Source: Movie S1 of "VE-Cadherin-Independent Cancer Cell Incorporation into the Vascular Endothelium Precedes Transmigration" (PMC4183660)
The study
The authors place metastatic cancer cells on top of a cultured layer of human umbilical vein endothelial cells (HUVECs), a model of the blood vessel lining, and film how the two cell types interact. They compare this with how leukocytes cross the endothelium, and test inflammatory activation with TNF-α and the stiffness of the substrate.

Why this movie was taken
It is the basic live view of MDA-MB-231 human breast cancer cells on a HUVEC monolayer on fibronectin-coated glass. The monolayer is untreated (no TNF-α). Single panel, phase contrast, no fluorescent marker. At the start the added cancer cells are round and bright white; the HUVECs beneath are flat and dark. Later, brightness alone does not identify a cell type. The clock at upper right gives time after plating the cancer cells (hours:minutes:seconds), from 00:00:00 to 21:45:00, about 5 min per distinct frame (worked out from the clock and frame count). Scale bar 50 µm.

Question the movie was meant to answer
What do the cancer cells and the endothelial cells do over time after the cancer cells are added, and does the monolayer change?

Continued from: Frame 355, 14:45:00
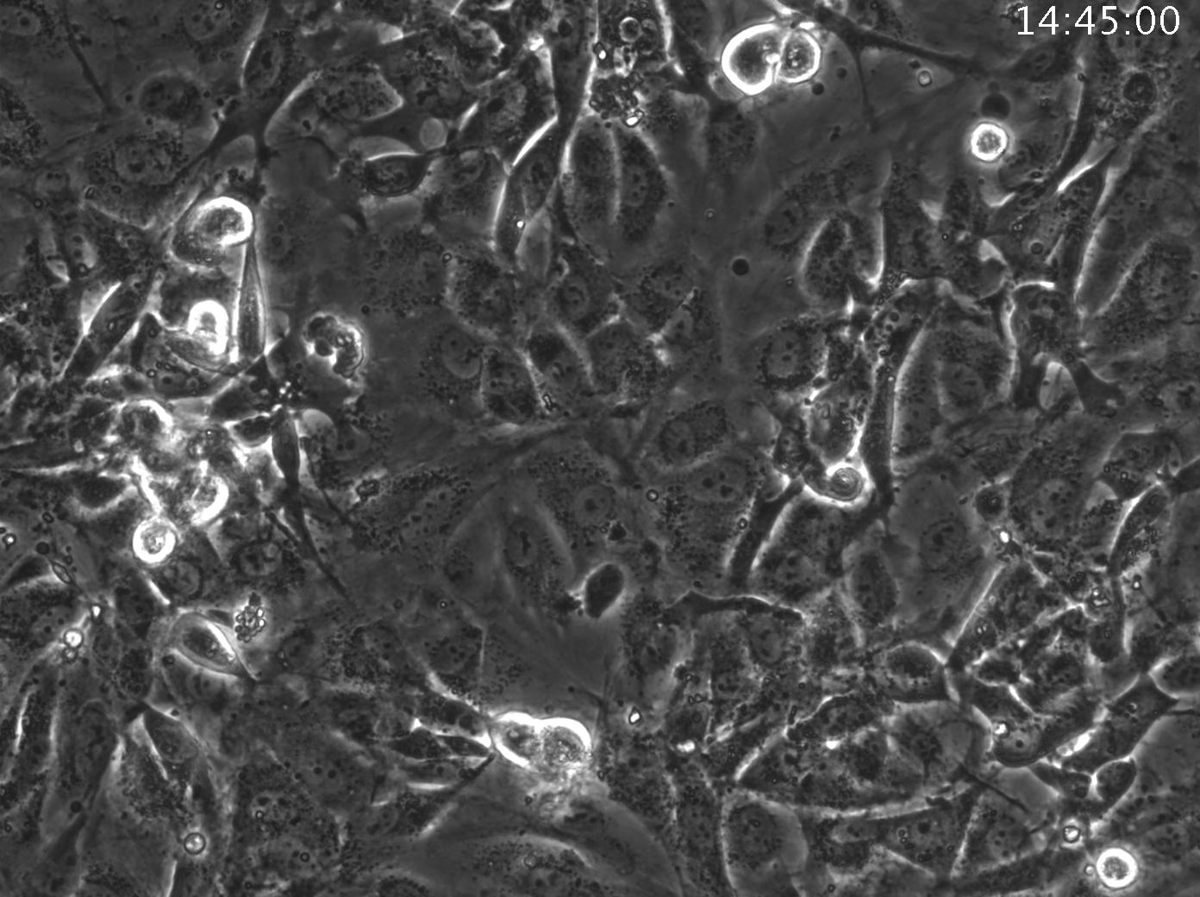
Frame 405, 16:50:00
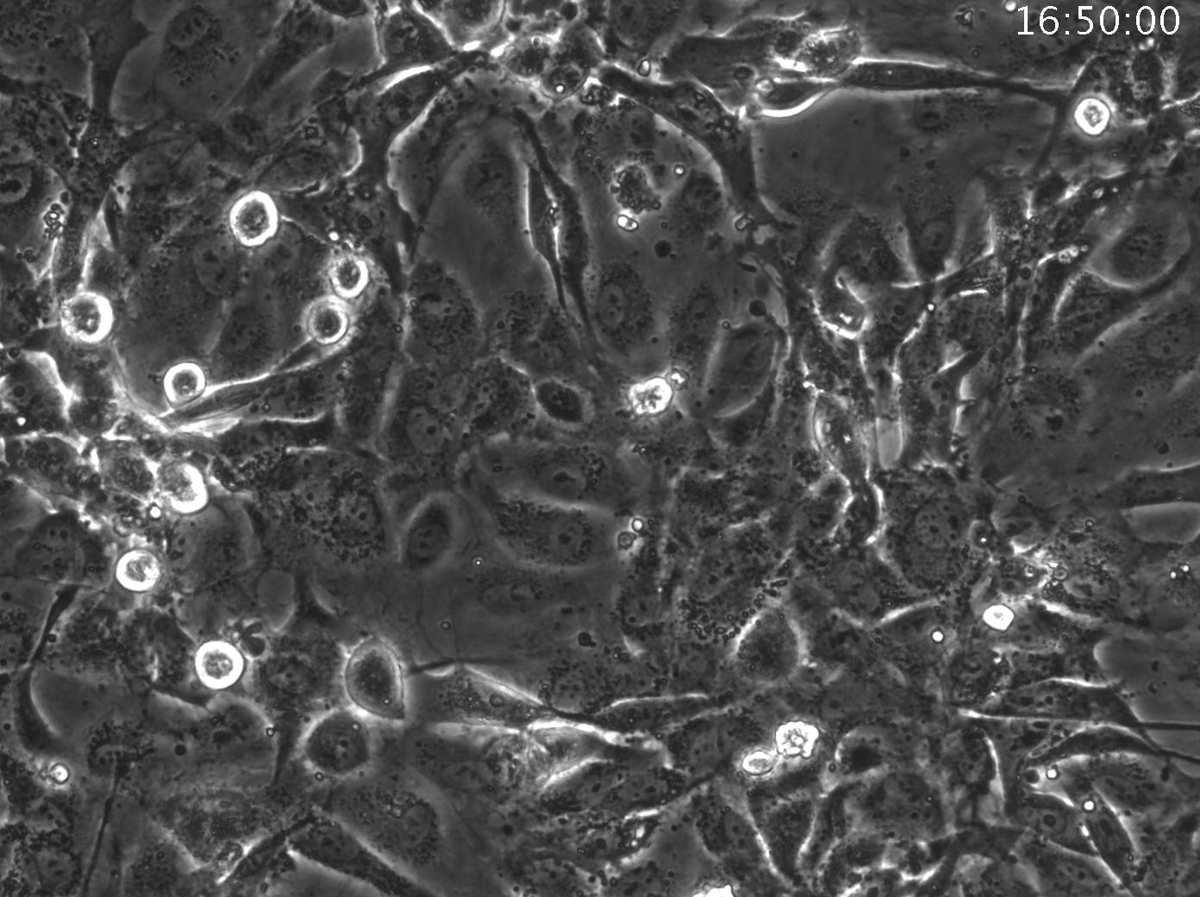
Spreading, rounding and death now go on side by side. The upper pair, round for hours, loses its outlines between about 15:27 and 16:30, leaving a bright-edged lamella and long dark processes. The lower group, which has flattened and rounded before, is two compact lobes until 15:47, turns ragged by 16:07, then flattens into streaked, elongated cells by 16:50. Adhesion has probably overcome cortical tension, although depth remains unresolved and the lower group may include a HUVEC.

In the old cluster, the lens-shaped cell rounds up by 16:30. Flat cells, probably HUVECs, come to fill a smooth patch ringed by round cells, as dark spindles swing from its middle to its edge; the spreading sheet may be pushing loosely held cells aside. Compact round cells occupy the site of the blebbed body by 16:07, weakening my suggestion of its death.

The central mosaic loses a cell of its own. A flat, angular member with granular cytoplasm, probably a HUVEC, pulls in at 14:47, is a refractile sphere by 14:55, blebs all over by 15:07 and condenses by 15:25 to a small refractile body that does not re-spread. This fits apoptosis, although nothing here marks it, and the neighbours still cover the site. Spindles again invade the central mosaic.

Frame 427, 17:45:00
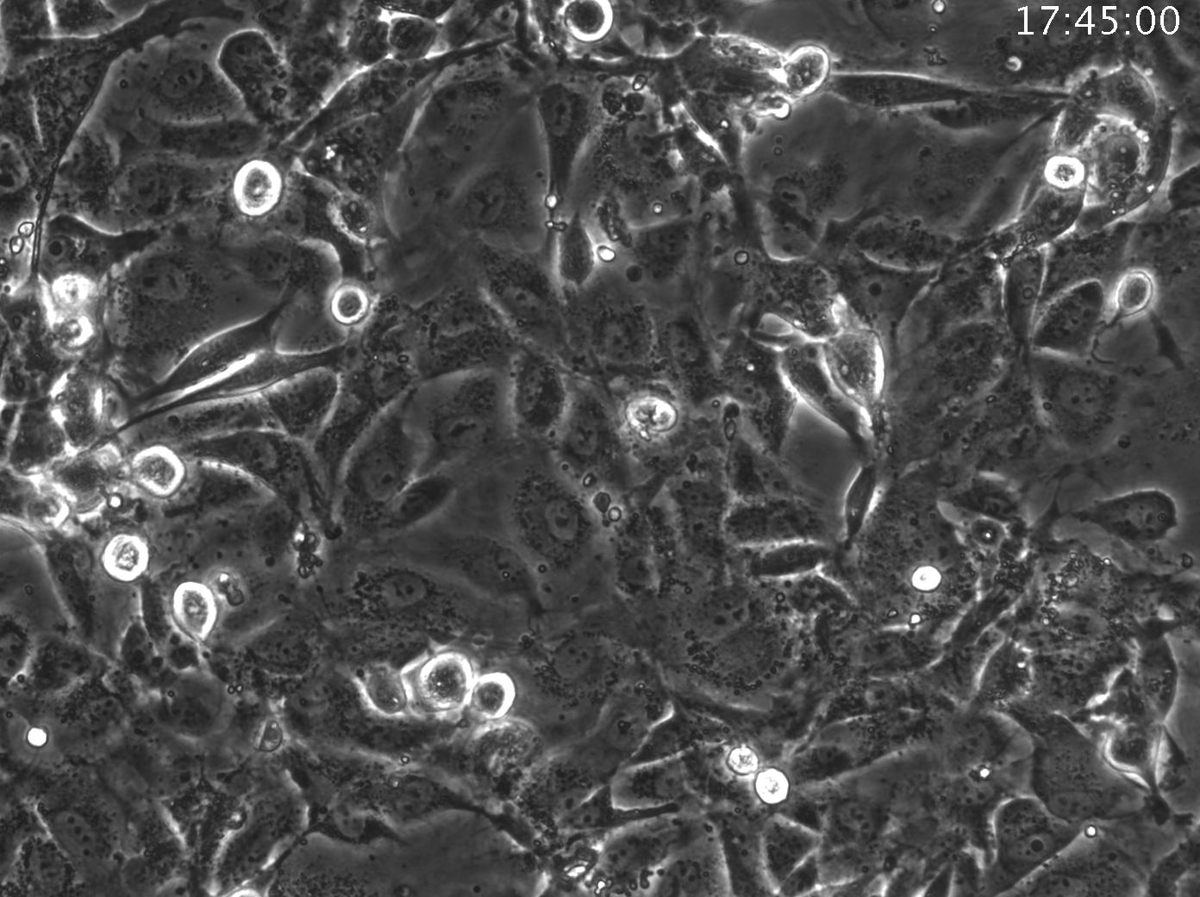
Cell commitment runs both ways in this hour. In the old cluster, a round cell resting on a dark spindle pushes out a thin veil by 17:00, dims to a hazy disc by 17:07, becomes a lens by 17:17 and narrows into a second long spindle parallel to the first by 17:45. Its contact with an already elongated cell may guide this polarisation, or both may follow the same endothelial border; depth remains unresolved. Nearby, one round cell fades from view while another turns pear-shaped, then rounds up again.

The spreading of the two pairs does not hold: the streaked cells of the lower pair round up between 17:07 and 17:17, and a round cell reappears by the upper pair's lamella by 17:27. Contraction or adhesion release would explain this. Beside the lower pair, a cell that had been flat at 16:40 and drop-shaped at 16:50 divides: it is spherical by 17:07, pinches at 17:30, is two touching cells at 17:32, and both have flattened by 17:45. Here rounding served mitosis, not detachment.

Spindles retreat from the central mosaic, whose flat cells, probably HUVECs, remain continuous. To one side, elongated cells bunch together around a smooth pocket, either a small gap or a thin lamella.

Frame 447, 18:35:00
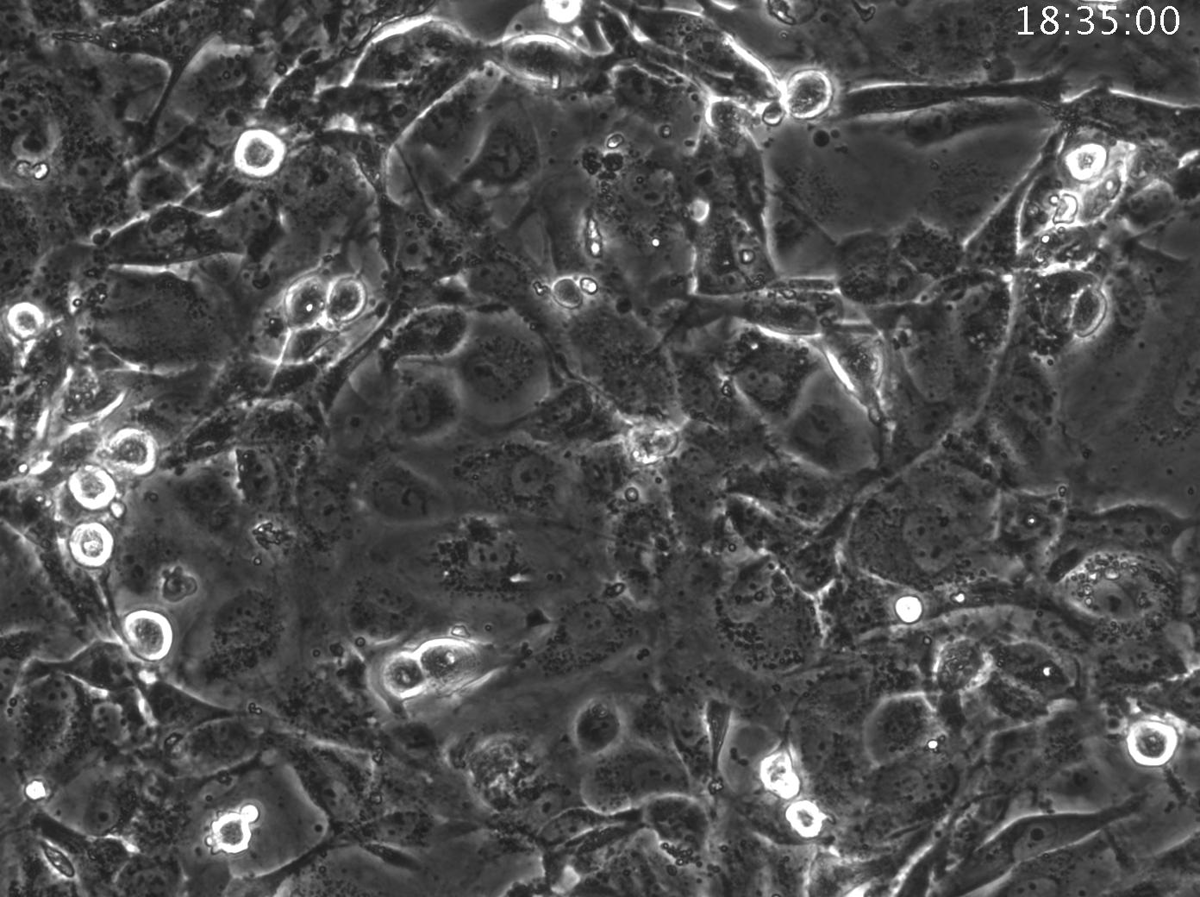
Many spread cells contract in this interval while the endothelium stays continuous, and compact refractile cells, reduced to a handful at 10–13 h, now number about ten again. The newly formed spindle beside the old cluster does not hold: both parallel spindles shorten by 18:02. One then tapers toward a neighbouring round cell by 18:17, and two touching rounded cells lie there by 18:27, one trailing a thin process by 18:35. Adhesion release with actomyosin retraction seems likelier than division of the round cell. At the far edge, an angular cell rounds up by 18:10, while the ragged lower group flattens into streaks by 18:17, then appears as two compact lobes again by 18:35. Conversely, a round cell at the upper edge narrows to a lens by about 18:27, probably by spreading.

Flat, granular cells, probably HUVECs, broaden through the centre as dark elongated cells leave. The row of round cells shifts outward with their margin, so they may be pushed aside. A nucleus becomes visible inside the smooth pocket, favouring a thin cell or a resealed gap over lasting bare substrate.

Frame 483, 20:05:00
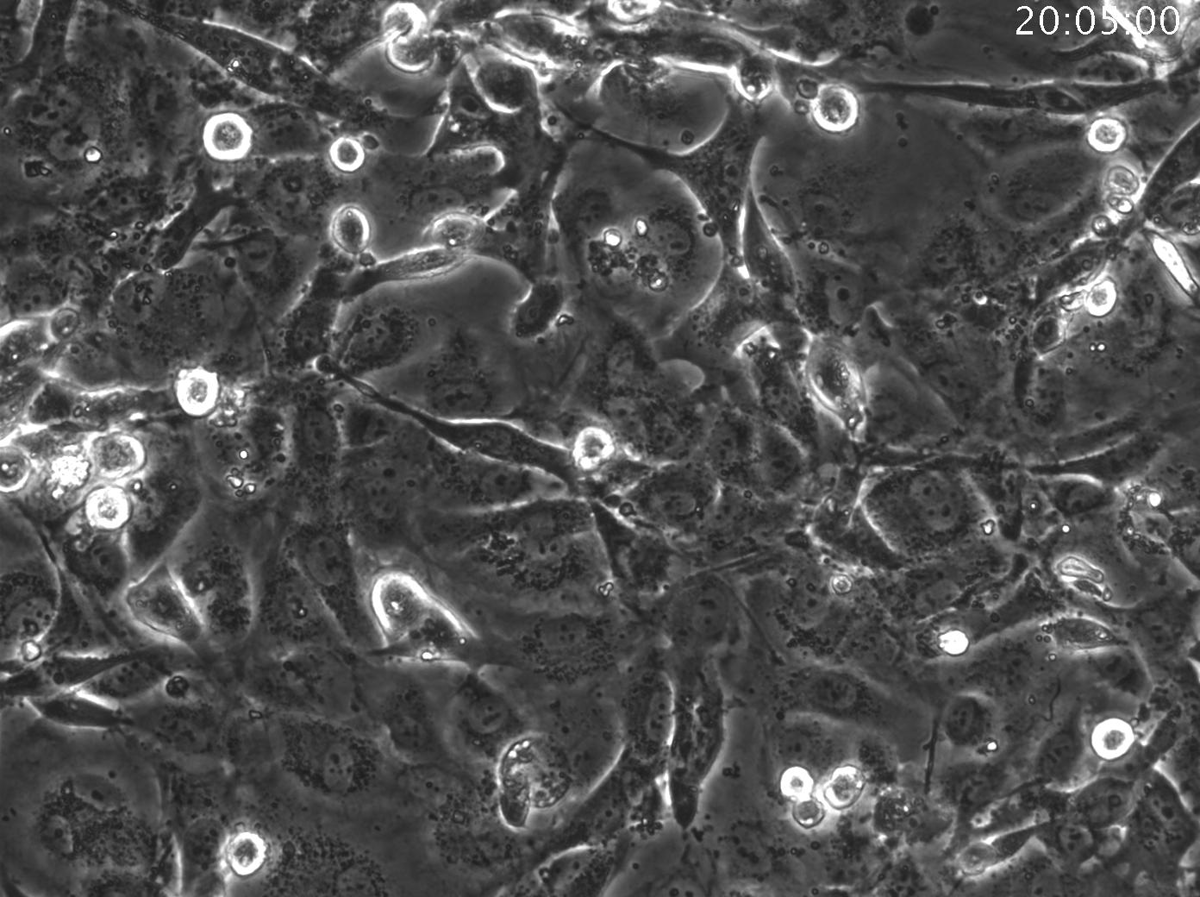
The mixed layer swings back toward invasion: elongated cells re-enter the centre that flat, granular cells had closed. From about 19:20 a dark cell near the old cluster draws out, and by 20:05 a long spindle crosses the central mosaic, with other spindles below. Higher up, dark branched processes outline scalloped smooth areas and a rounded flat island. Crawling cancer cells with local HUVEC retraction would explain this, but the smooth areas could be gaps or thin lamellae.

A cell that had let go spreads again. The lowest round cell of the row, which was lens-shaped until about 16:20 and then rounded up, becomes oval by 19:35, a hazy disc by 19:50 and an angular, bright-edged patch between flat cells by 20:05, probably through integrin-driven spreading, perhaps with insertion. The lower pair changes from two lobes into an arched wedge, though it has reversed before.

Within the cluster, one cell turns knobbly by 19:50 and remains so at 20:05; vigorous blebbing or early death would fit. Another has been ragged since 18:50, with granular fragments beside it, which could be shed blebs or debris.

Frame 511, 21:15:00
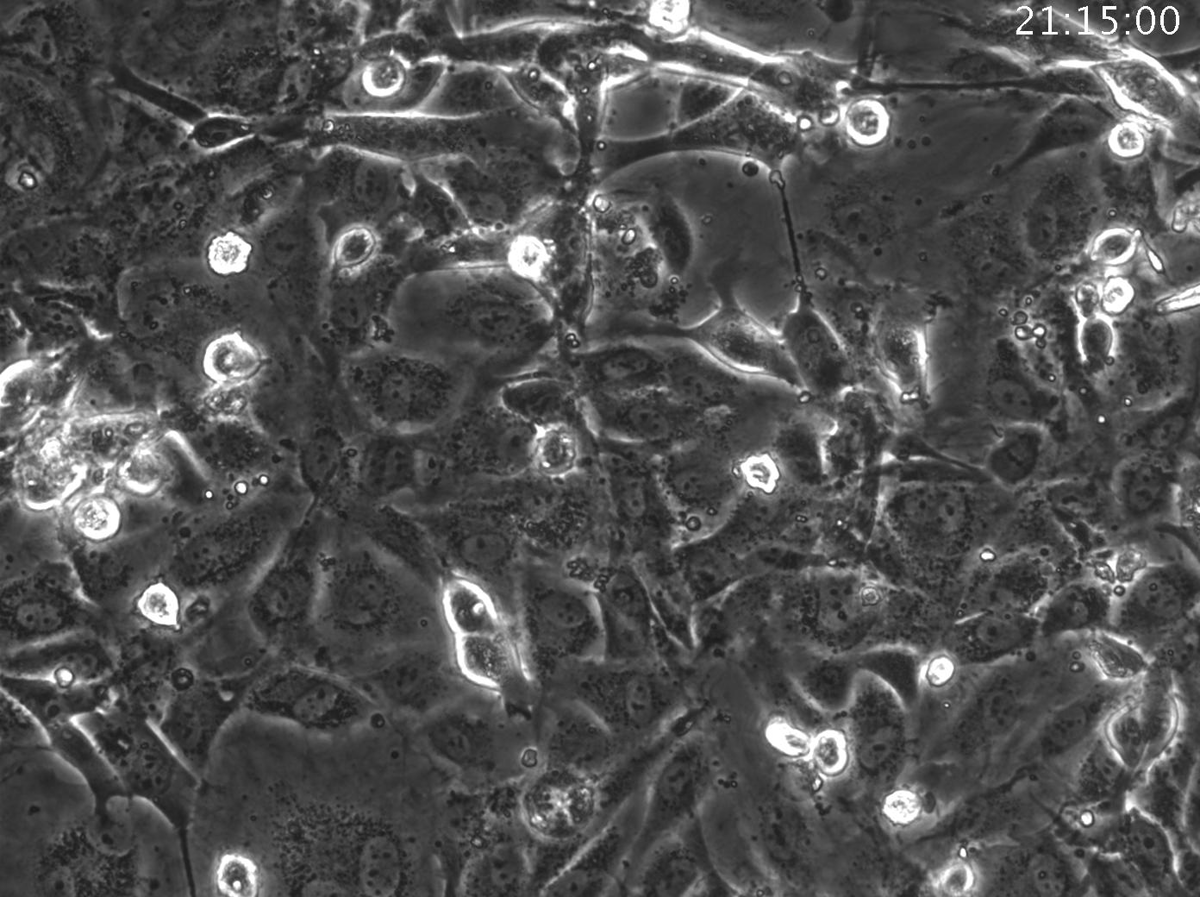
Contraction again undoes recent spreading, while flat cells, probably HUVECs, restore the central mosaic. The long spindle crossing it withdraws its far tip from about 20:27, branches briefly near 20:52 and is a short, bright-edged body by 21:15. Adhesion release with actomyosin retraction would explain this, and no lasting gap is obvious along its path.

The lowest cell of the row does not hold either: its angular patch narrows by 21:02 and is refractile and pear-shaped by 21:15, so this one cell has now spread and rounded up more than once. The arched wedge likewise becomes an oval, then two bright lobes. Conversely, a round cell toward the lower far edge flattens by 20:17 and remains bright-edged and irregular.

Higher up, elongated cells align into a band, and one endothelial-like or cancer-cell process thins to a taut thread, probably a retraction tether. Several cells turn knobbly, including one above the old cluster by 21:02 that then shifts roughly 30 µm; blebbing with weak attachment or early death would fit.

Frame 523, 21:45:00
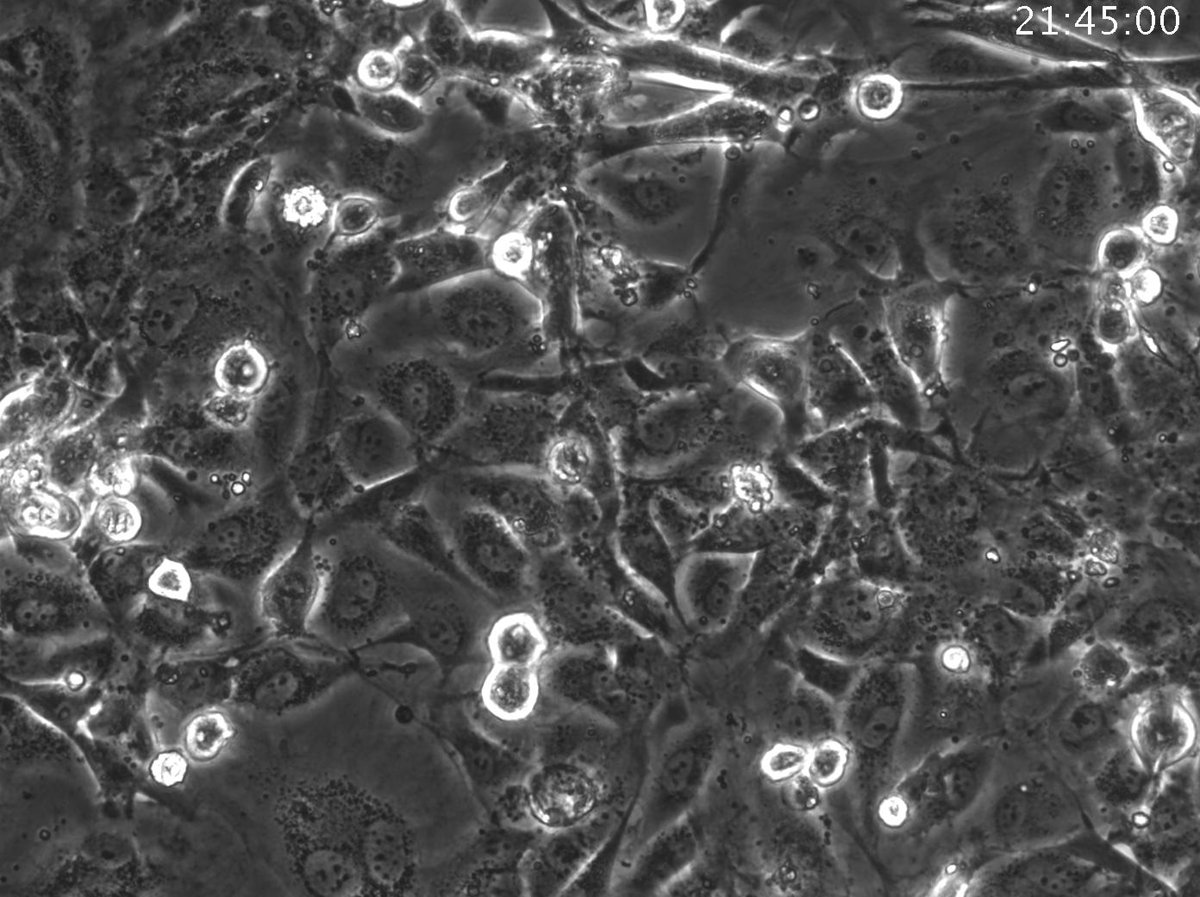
Contraction and re-spreading still alternate as the movie ends. The lower pair completes its retreat, losing its tapered tail to become two smooth, touching spheres, and the irregular cell near the lower far edge also rounds up, so its spreading was not lasting. At the lower near edge, a dark process shortens by 21:25 as a round cell shifts roughly 30 µm and two round cells appear; process recoil may have carried one, while another rounded up.

Higher up, a spindle contracts to a lens by 21:20, then spreads again from 21:30, showing that contraction need not mean death. The taut tether releases, and a nucleus appears in the adjoining smooth area, favouring a thin cell over a gap there. Two knobbly cells become more beaded, consistent with blebbing or apoptosis.

After nearly 22 hours, attachment remains uneven and reversible. About a dozen compact refractile cells are present, far fewer than at plating but more than the handful at 10–13 h, and some may be dividing or dying cells of either type. The endothelium is extensively rearranged, with flat cells, probably HUVECs, still forming broad continuous areas; permanent gaps and full transmigration remain unproven.

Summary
Untreated HUVECs form a thin sheet whose junctions and actomyosin let its cells divide, retract and re-spread. MDA-MB-231 cells land on it rounded and must build adhesions that outweigh cortical tension. For the first hour nearly all stay round, blebbing and shifting. Individual cells then flatten, often within about ten minutes (2:22–2:35), some only temporarily: the first polygonal cell rounds up again by 2:15. One goes continuously from round to long spindle between 4:47 and 5:22. Compact refractile cells fall from about forty at plating to a handful at 10–13 h, probably mainly through spreading, although detachment, death and movement out of the field could contribute. They then rise to about a dozen by the end, as spread or flat cells round up. Flat cells, apparently HUVECs, divide throughout the early hours (1:12–1:32, 1:47–2:05, two neighbours at 6:00–6:02, another at 6:15). From about 10:10, elongated cells of uncertain identity repeatedly cross and leave a mosaic of flat, granular cells, probably HUVECs, which re-forms each time (14:45, 18:35, 21:15). One flat, granular member of it rounds, blebs and condenses at 14:47–15:25, probably dying. At 21:45 the layer is heavily rearranged but still broadly continuous.

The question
The movie answers it partly. Cancer cells attach unevenly over hours, and some become flat or spindle-shaped among HUVECs; the sequences at 2:22–2:35 and 4:47–5:22 are the best evidence. This fits incorporation into the sheet, but phase contrast cannot separate cells on, within or under it, so transmigration is not shown. In the companion movie, VE-cadherin-GFP signal where the labelled cancer cells lie falls from above the field average to about half to three-quarters of it, which fits displaced junctions, although overall brightness also changes there. The monolayer clearly changes: compare the flat sheet at 0:00 with streaked borders and dark spindles at 5:45 and the mixed layer at 16:50 and 21:45. Small gaps are possible, but lasting ones are unproven. Without a HUVEC-only control, cancer cells cannot be shown to cause the change. TNF-α, stiffness and leukocytes are not tested here.

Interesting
1. Round cells return after 10 h, and flattened cells round up again (2:10–2:15, 17:07–17:17, 20:05–21:15). Weak adhesion, mitosis, death or release from the sheet could each explain some cases: a flat cell rounds and divides at 16:40–17:32, and uveal melanoma cells flatten into an endothelial layer, then round up and move beneath it (PMC4266671). I am confident of the shape reversal, not its cause. Labelled cancer cells with a histone reporter would identify mitosis; ROCK or integrin inhibition would test contraction and adhesion.

2. Cells within the sheet divide (1:12–1:32, 1:47–2:05, 6:00–6:15), and a flat, granular cell becomes a refractile sphere within minutes at 5:07, so brightness soon stops identifying cancer cells. In a fly epithelium, cells lower E-cadherin as they round for mitosis (PMC7132200); if HUVECs loosen junctions similarly, division could offer entry sites. Division is clear; a link to entry is speculation. Labelled HUVECs with VE-cadherin-GFP, with and without cell-cycle arrest, would test it.

3. Smooth pockets that resemble gaps later show a nucleus or join a broad cell (12:55, 18:35, 21:45). Thin lamellae may cover or reseal exposed substrate, so phase images could overcount holes. I am moderately sure. Membrane-labelled HUVECs, confocal depth sections and a fibronectin-access probe would distinguish covered from open areas.

